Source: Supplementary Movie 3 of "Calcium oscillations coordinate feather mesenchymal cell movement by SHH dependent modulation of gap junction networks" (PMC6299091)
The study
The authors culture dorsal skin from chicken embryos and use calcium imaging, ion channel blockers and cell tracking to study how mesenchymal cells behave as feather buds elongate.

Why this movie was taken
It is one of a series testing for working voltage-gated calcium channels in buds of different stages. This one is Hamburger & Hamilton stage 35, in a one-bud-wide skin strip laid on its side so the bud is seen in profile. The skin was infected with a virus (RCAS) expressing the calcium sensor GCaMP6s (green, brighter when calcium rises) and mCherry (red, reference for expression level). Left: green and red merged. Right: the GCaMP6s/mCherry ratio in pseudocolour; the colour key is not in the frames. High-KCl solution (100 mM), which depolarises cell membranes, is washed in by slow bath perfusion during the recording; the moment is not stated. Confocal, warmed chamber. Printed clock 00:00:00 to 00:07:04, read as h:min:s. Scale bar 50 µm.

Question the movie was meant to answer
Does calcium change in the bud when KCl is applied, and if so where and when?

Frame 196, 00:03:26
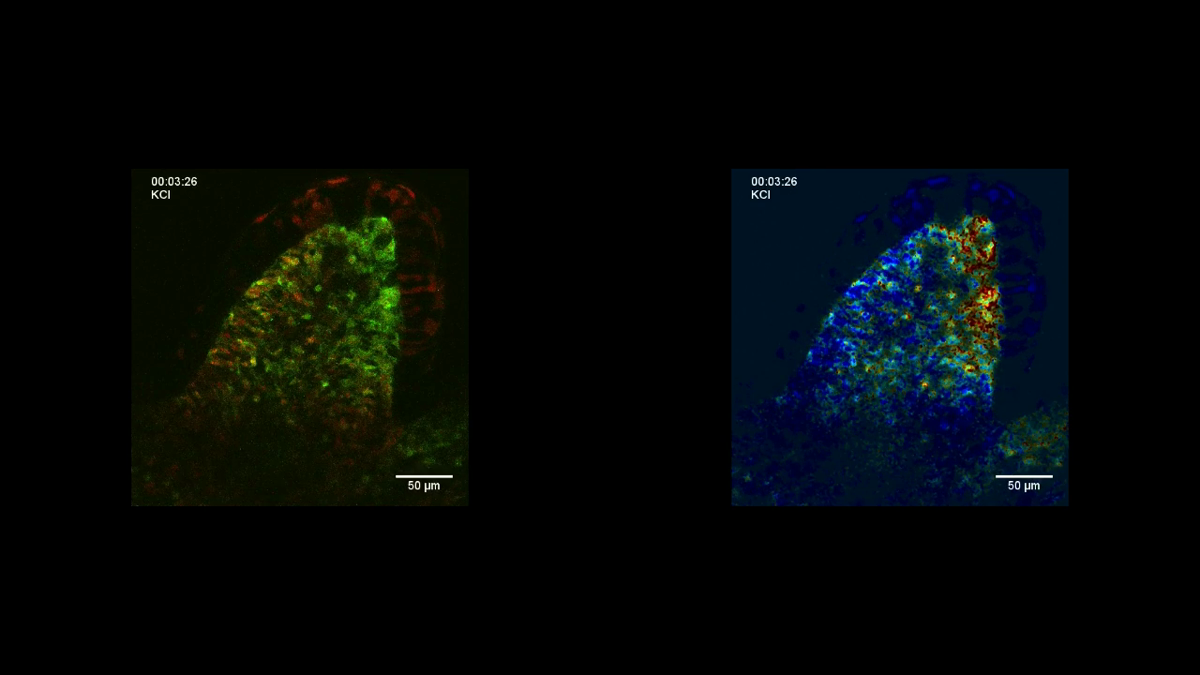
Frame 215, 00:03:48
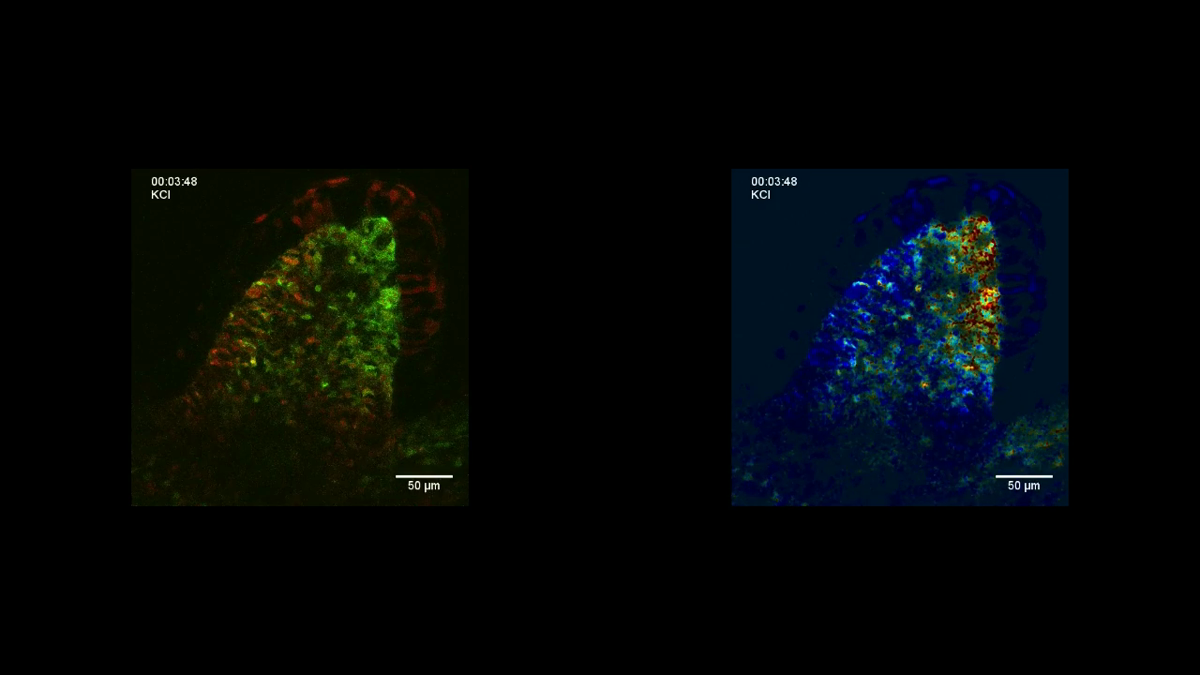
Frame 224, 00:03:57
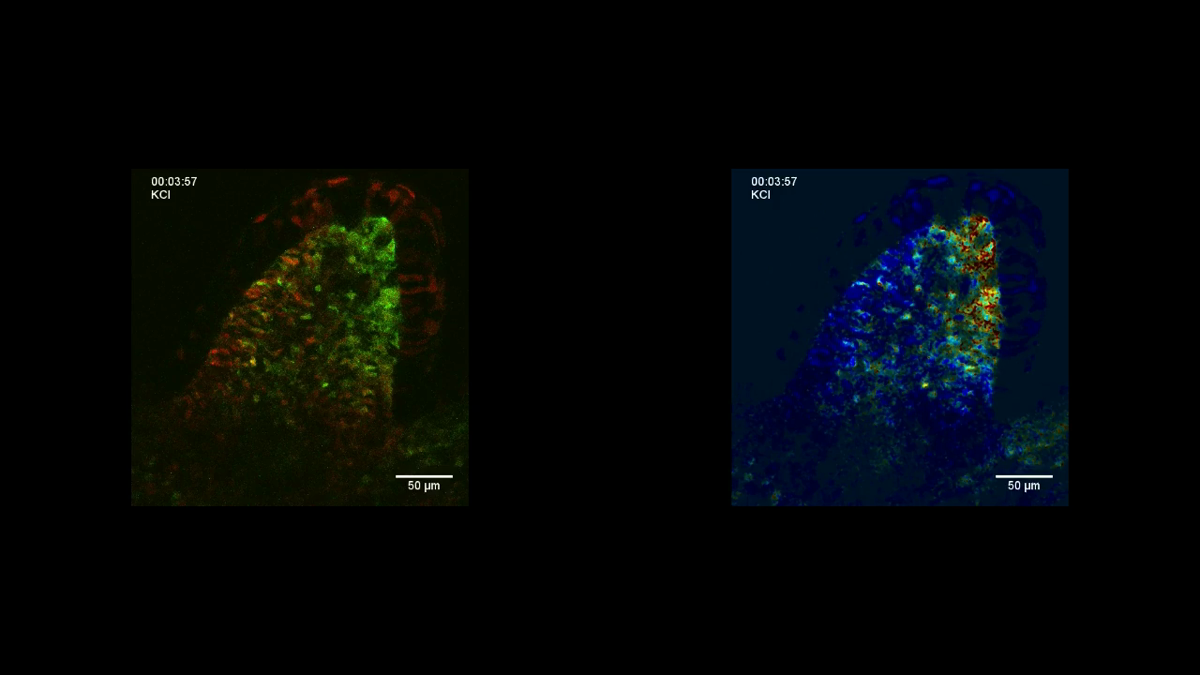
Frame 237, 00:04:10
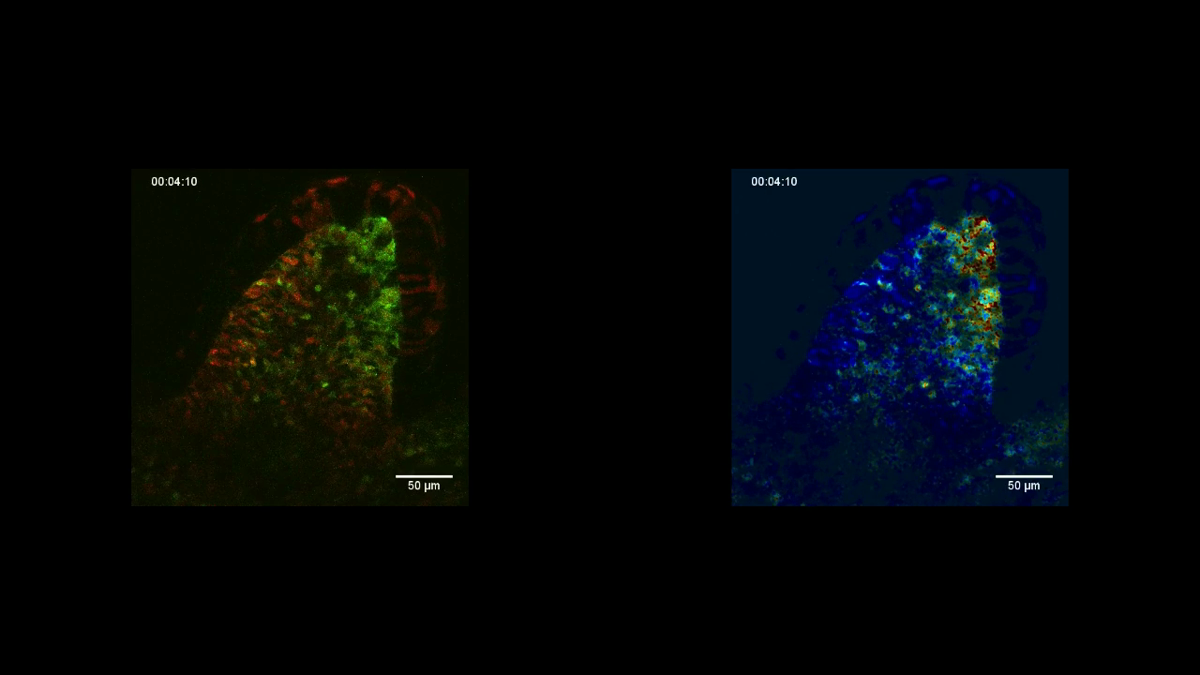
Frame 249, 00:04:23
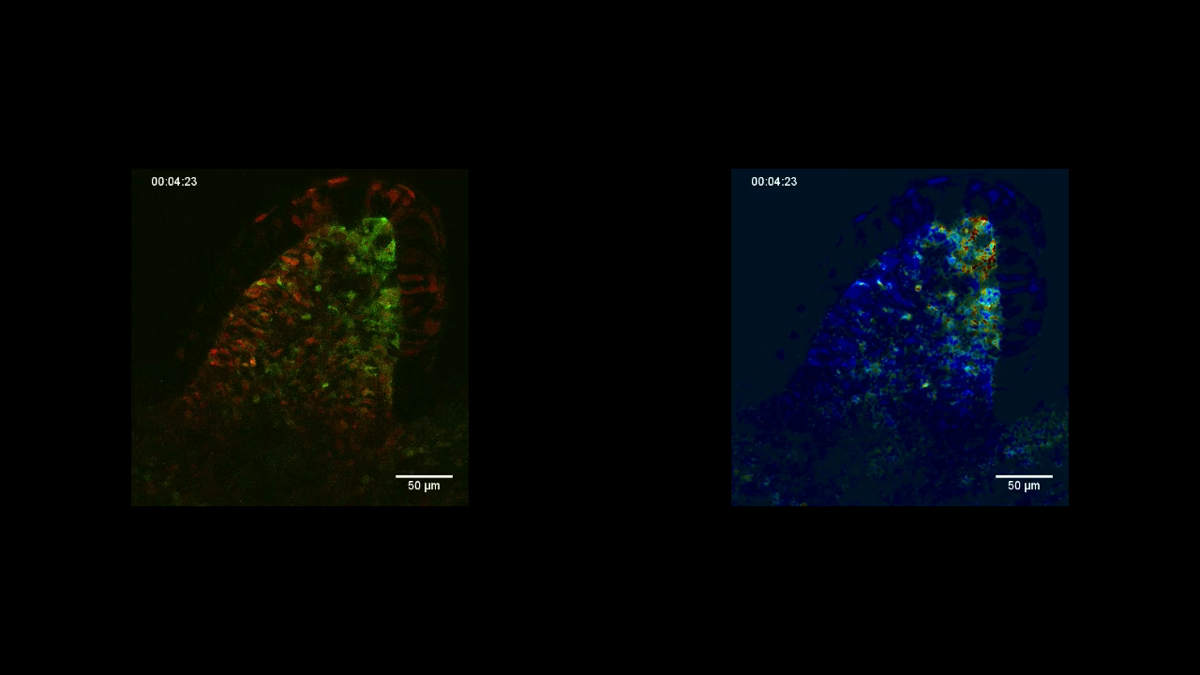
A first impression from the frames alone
Calcium recovery runs region by region toward the tip, and tip cells hold a plateau until about the time KCl is marked off. Seen: anterior cells fall from about 3:25 and lower then upper posterior cells from about 3:35, all while KCl is marked on. The cluster under the tip hardly changes until the label goes off (4:00-4:04), then falls about three times faster and half-recovers last, near 4:57. The upper margin rose at least as far yet fell sooner, so load alone does not explain the delay. Inference: tip cells may use slowly inactivating channels, store-operated entry or weaker extrusion, giving the distal growth zone a longer calcium signal for the same stimulus. Sensor saturation or local washout could mimic this.

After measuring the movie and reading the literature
Feather-bud tip cells recover last from potassium pulse
After a pulse of potassium makes calcium rise across a chick feather bud, calcium falls first on the front side and last in a patch under the rear of the tip, clearly in one recording and more weakly in a second of the same stage, while the cause is untested and the on-screen potassium label does not show when potassium reached or left the cells.

First, what could not be tested: no tracer, lower-affinity sensor or blocker was used during recovery, so the cause is open.

When high potassium depolarises this feather bud, calcium rises in the mesenchyme and then falls unevenly. The anterior side reaches half its peak at 240 s, lower posterior cells at 256 s, upper posterior cells at 269 s and the patch under the posterior corner of the tip at 293 s. The reader's order is right. Red stays steady and clipping is negligible.

Part of this order follows response size: tiles that rise more recover later throughout the bud (Spearman 0.63). The tip is later than that predicts. Matched to posterior tiles of similar peak ratio, 40 of 44 tip tiles keep more signal, and none of 287 other windows shows as large an excess.

The second H&H 35 side view, Movie 14, agrees but weakly. Its posterior-distal corner keeps 64% of peak at 330 s against 37% low in the posterior, but after matching only 19 of 26 tiles are later, by a small margin. Two younger side views show no tip delay but are weak, and a top view cannot test it. So the repeat is 1 of 4 movies opened.

The link to the KCl label is wrong. The tip begins to fall at about 230 s, before the label goes off, and the upper posterior margin steepens at the same moment; the tip curve is a stretched version of its neighbour's. Nor does the label time the tissue: bath exchange takes up to 2 min, calcium starts about 50 s after the label here, and in Movie 14 it peaks after the label has gone. Washout near 290 s is inferred.

The best reading is a regional difference in how posterior-distal cells end a calcium rise. Slow channel inactivation, store-operated entry, weak extrusion and gap-junction sharing are candidates only. A sensor near its ceiling could shrink the gap to about 7 s, and late potassium loss at the tip is argued against only by near-equal rise times.

The paper plots this recording as one whole-mesenchyme average and measures only the peak. Figures 1 and 3 and the supplement and review passages searched do not give recovery by region; the Supplementary Fig. 8 image could not be opened. Searches found no report elsewhere. It deserves longer KCl, a bath tracer and a lower-affinity sensor, in more buds.

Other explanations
1. GCaMP6s near its ceiling, or calcium load higher than the ratio shows (20%). For: flat top 206-236 s; tip and neighbours reach similar peak ratios; recovery correlates with ratio; simulated occupancy 0.97 shrinks the tip-upper gap from 23-26 s to 7 s. Against: dim and bright tip tiles are equally late, though out-of-plane red could dilute ratios; Movie 14's published colour scale is 0.25-0.45 against 0.6-2.5 here (gains may differ).
2. Potassium leaves the tip last (20%). For: slow exchange, no tracer; the anterior side both rises first (half-rise 182-184 s) and falls first. Against: tip and upper posterior half-rise within about 1 s yet differ by 24 s in half-fall; decline starts at 230 s, probably before washout. Not excluded.
3. Tip held until label off, or a pure time delay (under 5%). Against: break at 230 s shared with upper posterior; stretch beats shift.
4. Focus, drift, bleaching, display clipping (under 5%). Against: steady red, negligible clipping; Movie 14 drift at most 1 px.

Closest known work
PMC6299091 (source, opened): nearest. Same bud and stimulus; reports posterior-distal start of spontaneous oscillations, posterior and distal KCl responses, and biphasic cells. New here: only the regional order of recovery and the posterior-distal excess at matched peak ratio.
PMC11161087 (opened by keyword): gap junctions in feather patterning; no KCl recovery data in passages found.
PMC3499395 (search opening only): transient and sustained calcium influx during depolarisation of mouse aorta; same general kind, no regional map.
PMC5138832 (search opening only): slow, high-affinity GCaMPs distort transients; supports the sensor rival.
PMC5904127 (search opening only): GCaMP perturbs L-type channel gating; a further caution.

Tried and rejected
First background box overlapped the 'KCl' text and gave false half-fall times; moved in a check and those recovery times discarded (half-rise times in a check are from before the signal peak but share this box; a check, with a fixed background, gives 187-188 s for tip and upper posterior). First Movie 14 time axis was stretched to 541 s; the printed clock ends 8:01, corrected in a check. A check failed on a missing file. Ordering as pure load: explains much of the broad trend, not the Movie 3 tip excess. Late second rise in Movie 14 (about 340-400 s) noted, not explained.

